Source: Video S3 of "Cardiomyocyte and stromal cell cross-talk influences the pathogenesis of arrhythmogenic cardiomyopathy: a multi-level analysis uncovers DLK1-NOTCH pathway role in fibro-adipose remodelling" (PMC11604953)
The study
The authors combine human iPSC-derived cardiomyocytes (85%) with primary human cardiac stromal cells (15%). Each cell type is either healthy control (HC) or from an arrhythmogenic cardiomyopathy (ACM) patient with a PKP2 mutation (c.2013delC), giving four co-cultures. They test how each cell type affects the other.

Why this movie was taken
It is one of four example videos from the contractility recordings. It is a single grey transmitted-light view of a co-cultured monolayer at day 10, with no fluorescent marker and no printed label, clock or scale bar. Monolayers were filmed with a 40X air objective at 100 frames per second and about 37 °C, beating spontaneously or paced by electrodes at 0.5, 1 or 2 Hz; recordings lasted 20 s. Motion was analysed with MUSCLEMOTION. The caption names neither co-culture nor pacing rate; the order of groups suggests ACM cardiomyocytes with HC stromal cells, but this is unsure. Many frames in the file are repeats, and playback speed relative to real time is not stated.

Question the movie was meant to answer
How does this monolayer contract and relax over time, and is the pattern regular?

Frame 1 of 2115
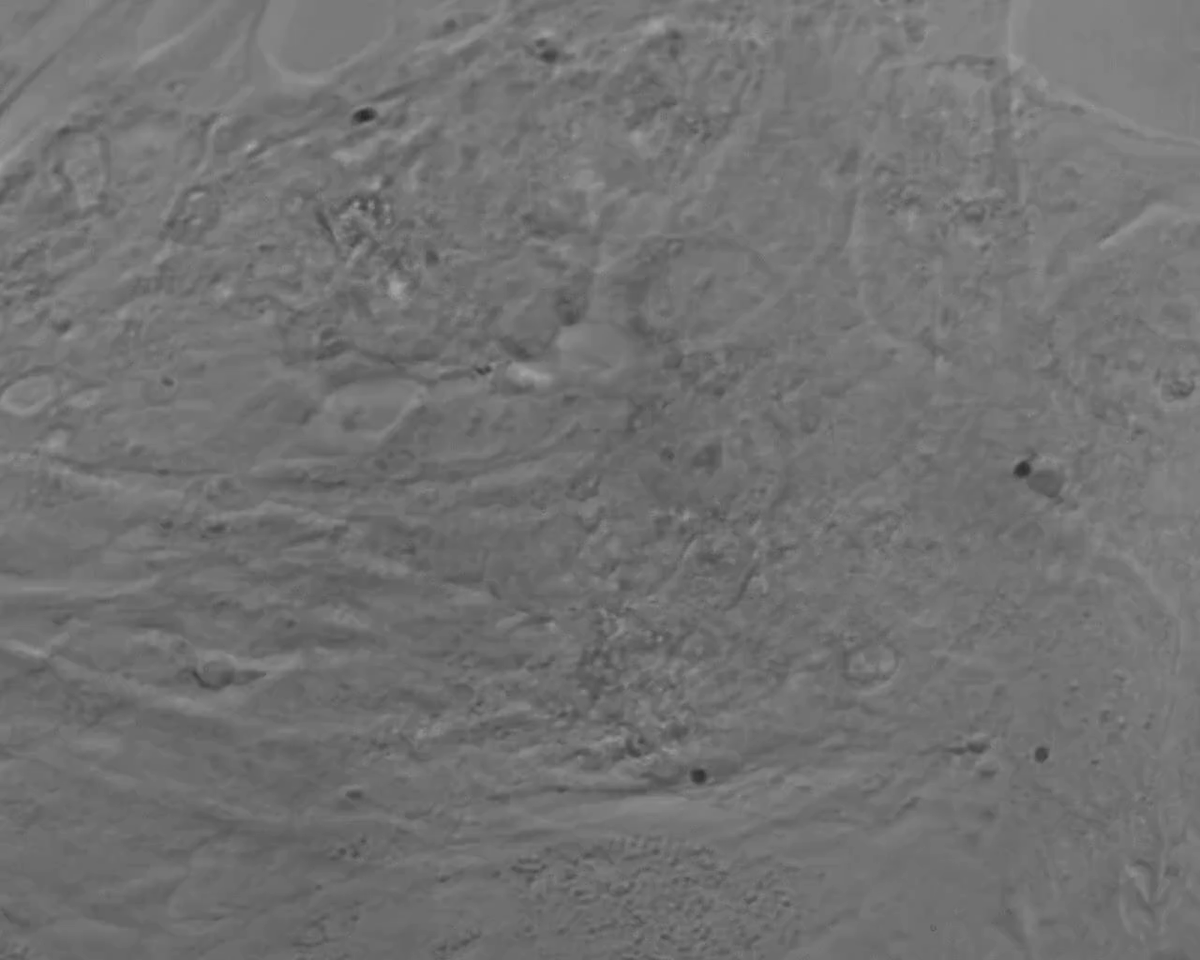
This is a day-10 sheet of iPSC-derived cardiomyocytes mixed with a minority of primary cardiac stromal cells. In a cardiomyocyte, each action potential opens L-type calcium channels, the calcium that enters triggers further release from the sarcoplasmic reticulum, and sarcomeres shorten until SERCA and the sodium-calcium exchanger clear the calcium. Gap junctions pass excitation between cells, while desmosomes, where plakophilin-2 links cadherins to desmoplakin, carry the pull. Loss of PKP2 is known to weaken this adhesion and also to disturb connexin43, sodium current and calcium handling (PMC8497808). Stromal cells do not beat, but they lay down matrix, load the myocytes mechanically and may couple to them electrically. The recording asks whether this mixture contracts and relaxes regularly.

The cells have formed a nearly continuous layer, open only at a few smooth-edged gaps along one margin. Elongated, roughly parallel cells or fibre bundles run through one side, flatter and broader cells occupy the other, and granules cluster in several places, probably around nuclei. Without markers, neither cell type nor genotype can be assigned, and sarcomere striations are not resolved. One still frame cannot show whether the sheet is resting or mid-beat; the granule clusters and cell borders will serve as natural markers of its displacement.

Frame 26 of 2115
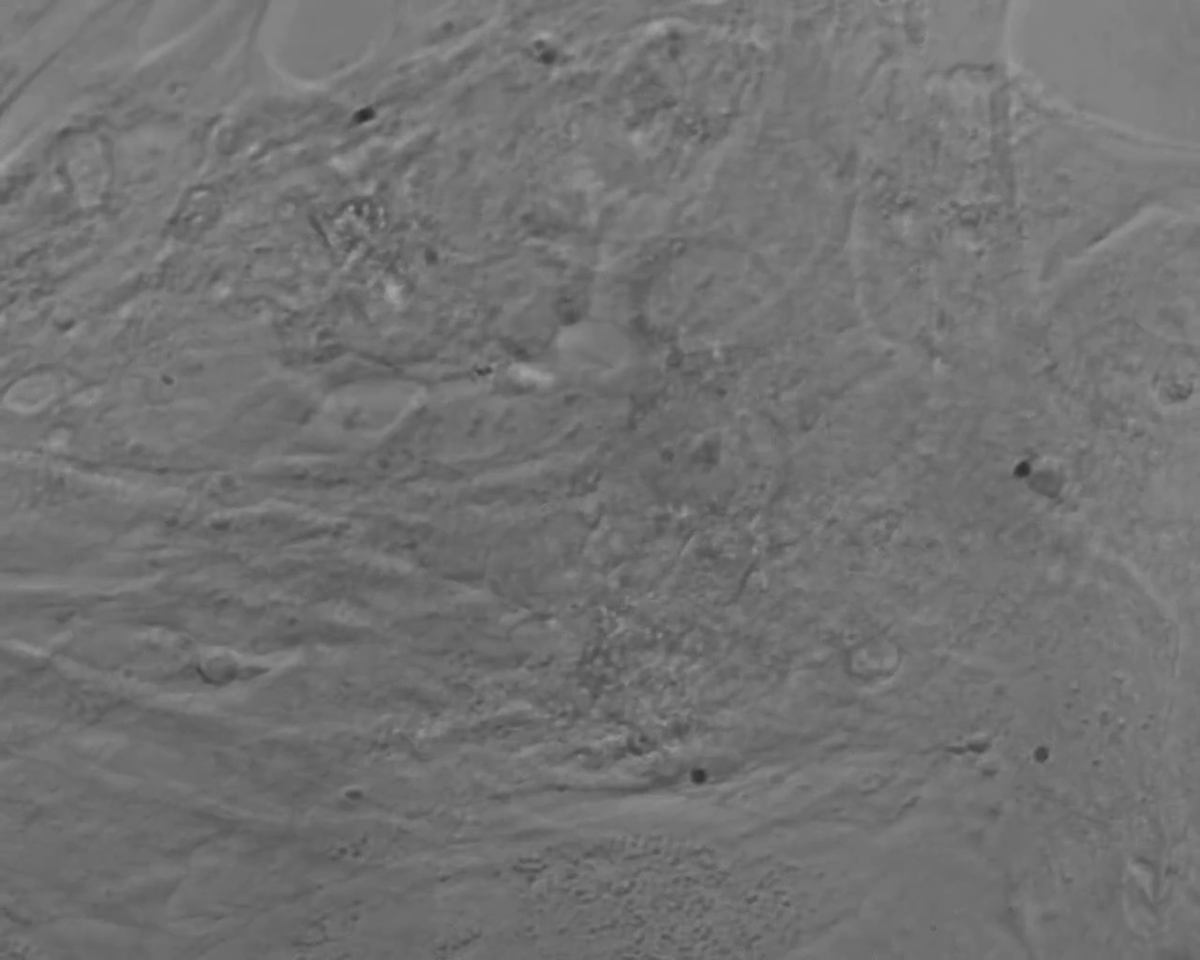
The sheet rests for most of this interval and then begins to contract near its end. Granule clusters and cell borders hold their positions through about frame 17; by frame 21 the granular cell in the upper sheet and the gap edges have begun to move, and by frame 26 the small body among the parallel fibres is moving the other way. The movement is already roughly a third of the full stroke in many places. Opposed motions in different regions argue for myocytes pulling on their neighbours rather than stage drift, which would carry everything the same way. A small refractile spot brightens at the base of a large rounded outline, probably because the cells there bunch and thicken.

The likely cause is a calcium transient engaging the sarcomeres, with cell junctions and matrix passing the pull to stromal or passive cells. The slight lead of the upper region could reflect the direction of excitation or local stiffness. A single small shift cannot yet establish a full beat, and the quiet phase cannot be timed in seconds without the playback speed.

Several dark spots stay fixed while nearby structures move, so they probably lie outside the tissue and cannot report its motion.

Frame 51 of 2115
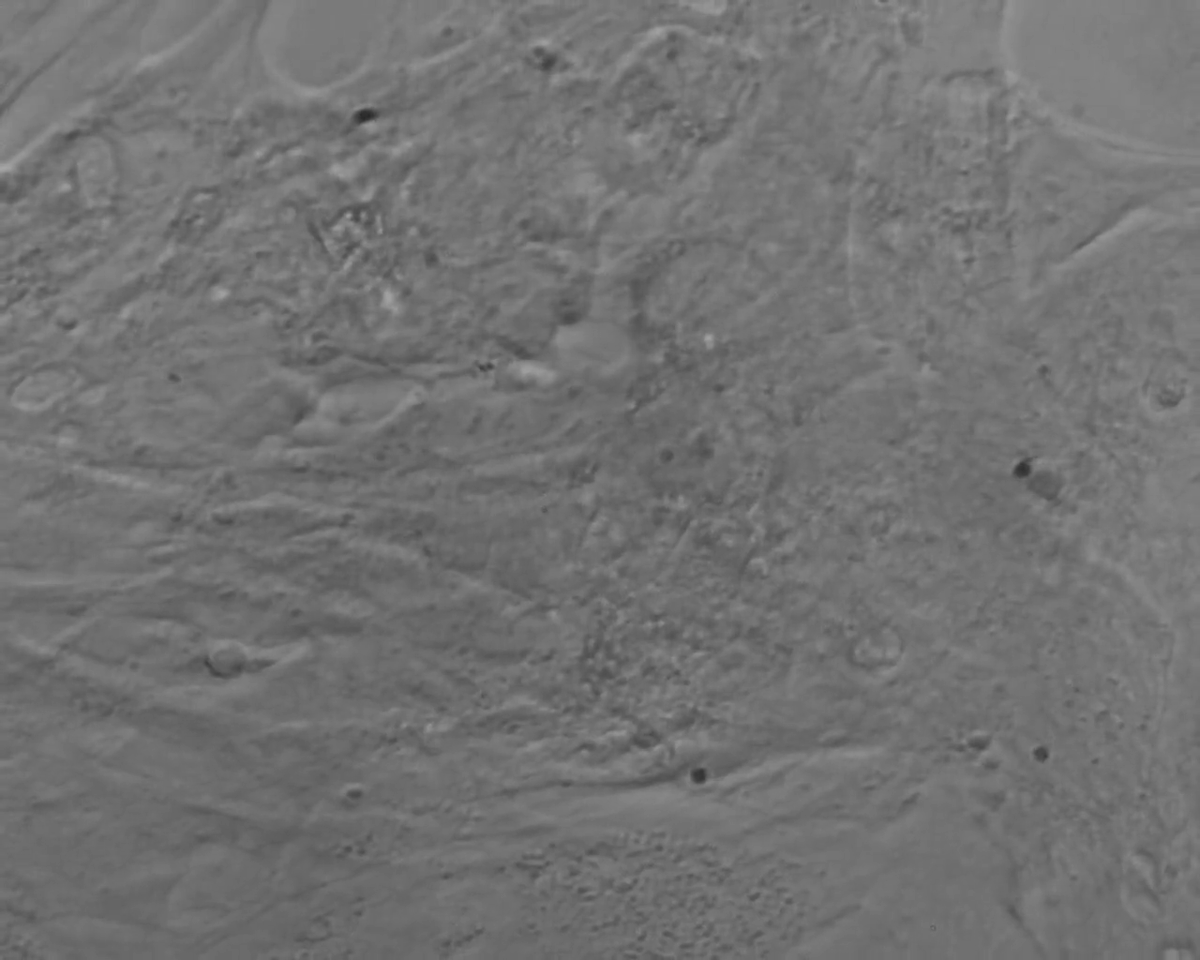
The sheet carries on into one contraction, its two sides drawing toward a central zone, and it has not relaxed by frame 51. Oval cells at the margin beside the parallel fibres move inward, the small body among the fibres moves with them, and the rounded cell at the far edge of the flatter side moves toward them. Most of the travel is over by about frame 41, then the movement slows toward a plateau, as expected when sarcomere force rises quickly and comes into balance with the load. Opposite sides converge, so the tissue is shortening rather than drifting; the fixed dark spots do not settle this.

Deformation is uneven. The band between the upper granular cell and the pale lens-shaped cell is squeezed by roughly a tenth, and a crease deepens beside that lens-shaped cell, probably a softer or passive cell buckled by its shortening neighbours. The granular patch at the lower edge moves only about a quarter to a third as far as the fibre body, so the strip between them is stretched. Those lower cells may be well anchored, weakly contracting or passive. Myocytes are presumably still generating force while calcium remains high, and the junctions here transmit the pull without visible tearing.

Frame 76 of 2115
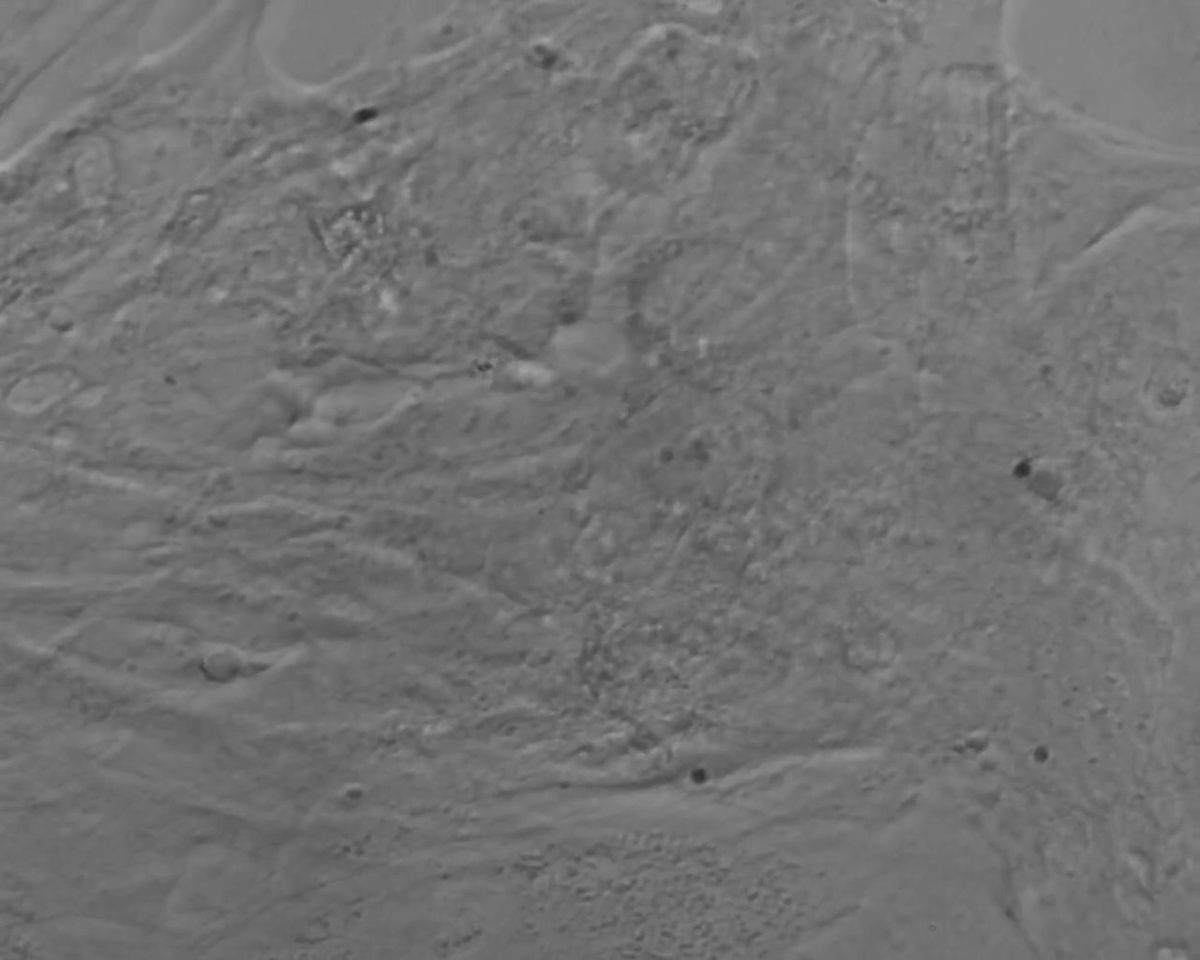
The sheet passes its peak near frame 61 and begins to relax, with the fibre region letting go first. By frame 76 the oval cells at the fibre margin and the small body among the fibres have drifted back outward, the body by about two fifths of its travel. The rounded cell at the far edge of the flatter side moved slightly further inward until about frames 61–65, then started back, but has given up only about a fifth. The upper granular cell has hardly released at all. These unequal recoveries cannot come from stage drift.

In the fibre region, calcium is probably being cleared, so cross-bridges detach and stretched matrix and titin recoil. The slower regions may clear calcium later, relax more slowly or be held by still-active neighbours. Late activation is a poor explanation for the upper granular cell, because it was among the first to move. Motion alone cannot separate the remaining causes. The crease beside the pale lens-shaped cell persists, so relaxation is incomplete.

Such regional mismatch could reflect uneven calcium handling or uneven stiffness, perhaps from stromal cells, but one beat does not show irregular rhythm.

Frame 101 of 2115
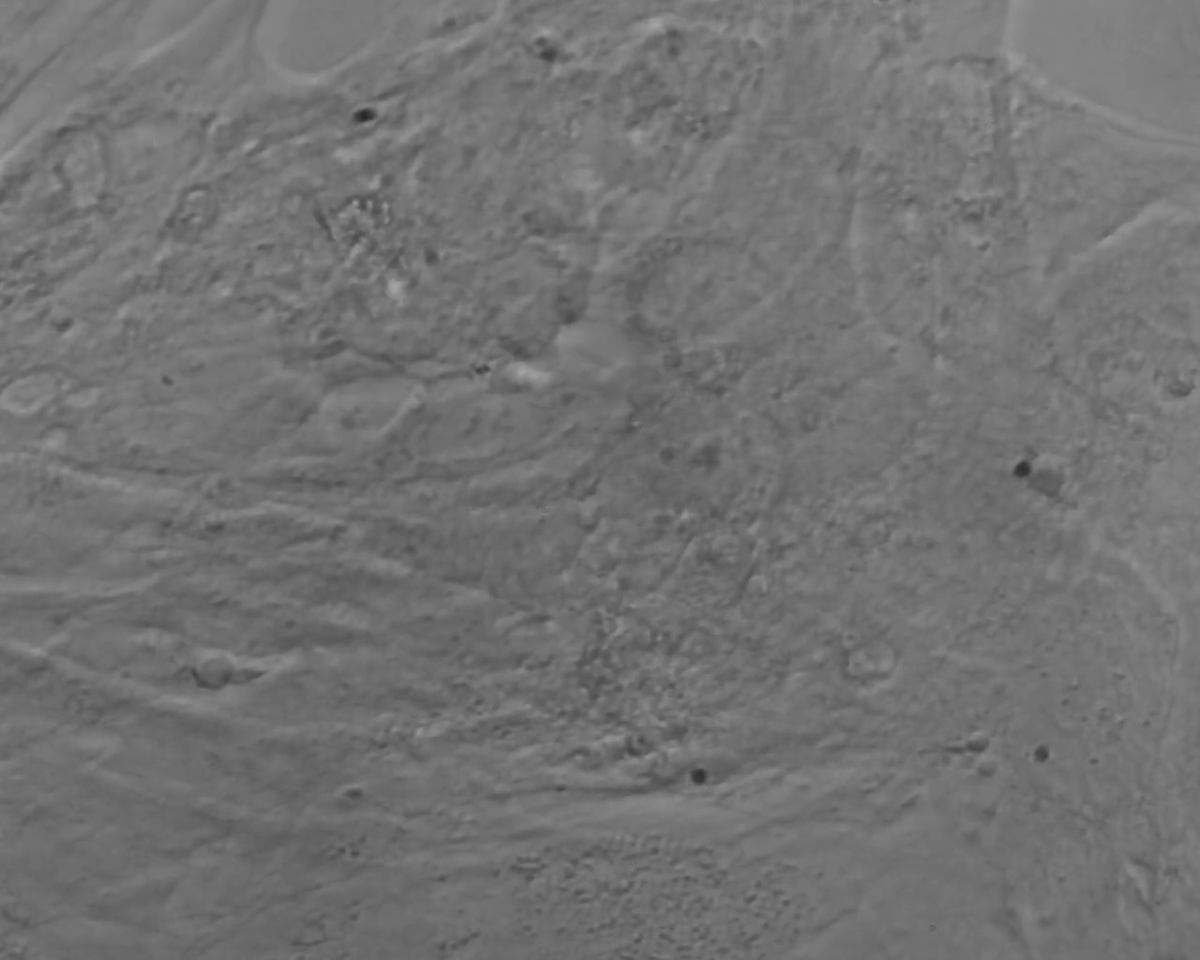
The sheet completes its relaxation, with the flatter side and the upper granular region trailing the fibres. The rounded cell on the flatter side drifts back outward, the tall cell beside the upper gap shifts the same way, and the gap's edge recoils, while the oval fibre-margin cells and small body finish moving outward in the opposite direction. Half-release comes about five frames later at the far-edge rounded cell and tall cell than at the fibre body, and about eight to nine frames later in the upper granular cell, so the regions overlap rather than relax in turn.

The crease beside the pale lens-shaped cell flattens gradually and is nearly gone by about frame 93, leaving that cell broader and its interior clearer. This supports reversible buckling by shortening neighbours rather than a lasting tear or detachment. Falling calcium is probably ending cross-bridge force, letting titin, matrix and passive cells spring back.

The flatter side lagged less at the start of the beat than it does at release, so slower relaxation or continued holding by neighbours fits better than late activation alone. By frame 101 all regions are back near their starting places, completing one contraction–relaxation cycle; regularity still needs later beats.

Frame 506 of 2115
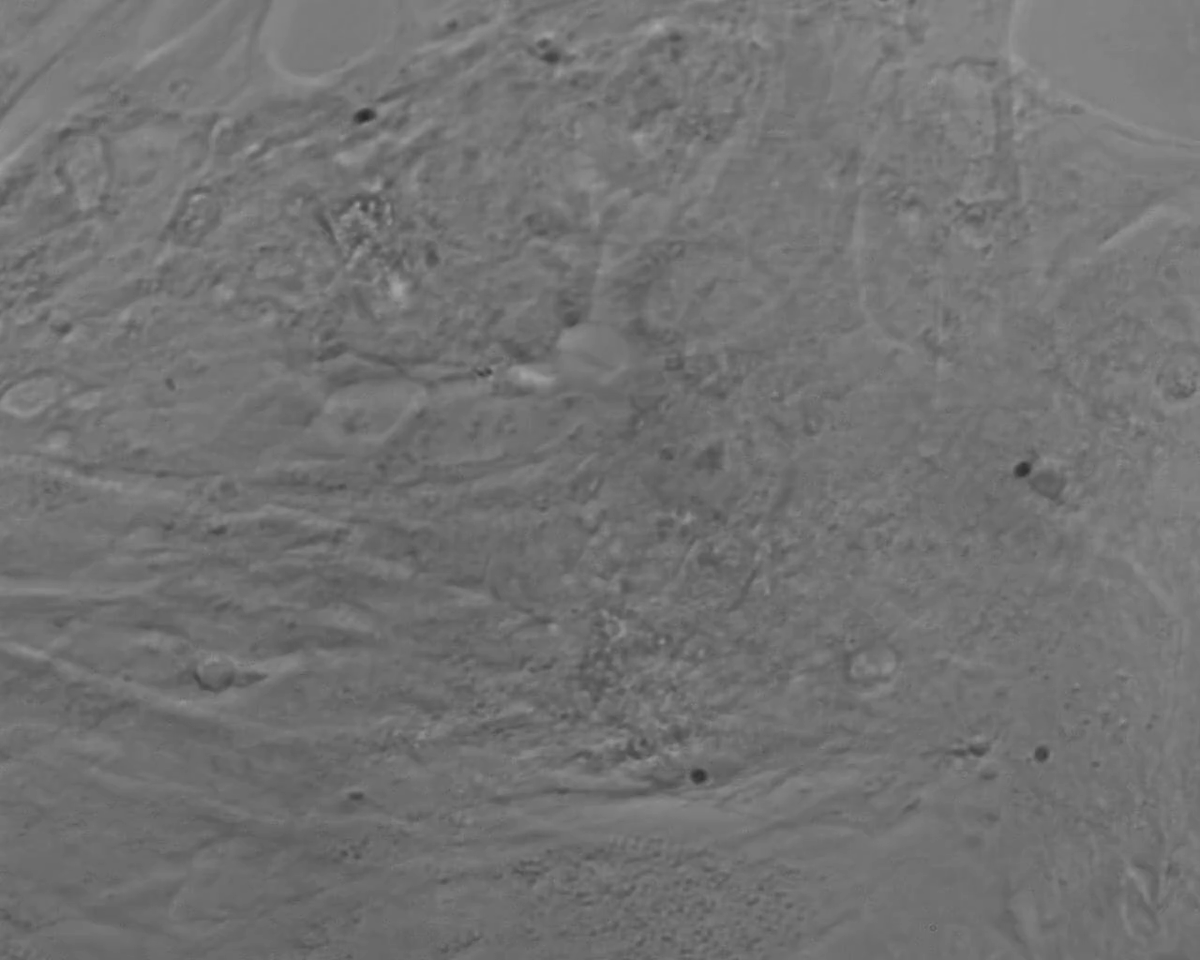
The sheet repeats essentially the same beat four times in this interval, so the contraction is recurrent and the tissue recovers from each one. In the last of these, the small body among the parallel fibres holds its place through about frame 416, is drawn inward by 431, stays near its furthest point to about 467, and is mostly back by 485. The crease beside the pale lens-shaped cell deepens more slowly, peaking near 456–469, and is smooth again by 506, so buckling again outlasts the fibre pull. That supports the staged release seen earlier, through slower relaxation nearby or viscous recoil of a passive cell.

Buckling at the same spot suggests a stable pattern of stiff, pulling and yielding cells, with no visible new gap or tear. At 506 the fibres, flatter cells, gap edges and lower granular patch are all displaced the same way compared with 101, by about a fifth of a beat's travel. That is drift of the whole field, not a change in resting length. Successive contractions begin 99–100 frames apart, so calcium release is being triggered at an even rate, whether by electrodes or by a stable pacemaker.

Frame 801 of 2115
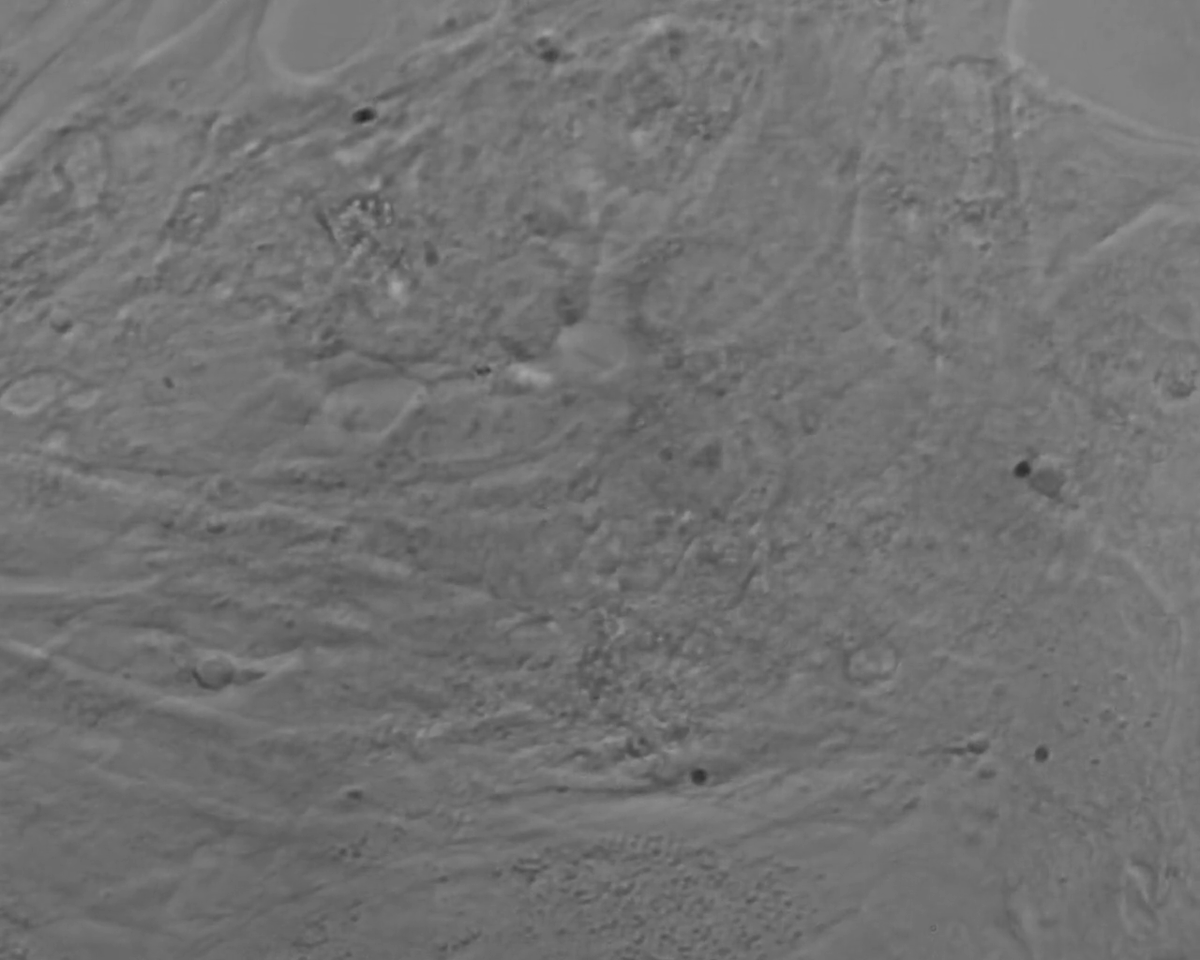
The sheet is still repeating the same beat with no visible change in its pattern. The small body among the parallel fibres starts inward between frames 713 and 726, is furthest in near 751, and is back by about 789. The crease beside the pale lens-shaped cell is deepest from about 751 to 776 and smooth by 801, again outlasting the fibre pull.

At 801 the tall cell on the flatter side and its nearby gap edge are displaced from their places at 506, but the fibres and lower patch are displaced equally and the same way. The field has drifted partly back, so this is neither lasting shortening nor a relaxation tail.

The three beats of this interval start 99–100 frames apart and travel equally far, so each excitation probably releases a similar amount of calcium and engages a similar force. If the file keeps the recording rate of 100 frames per second, this is near 1 Hz and possibly paced, though the playback speed is not stated. No new gap suggests junctions are holding at this scale.

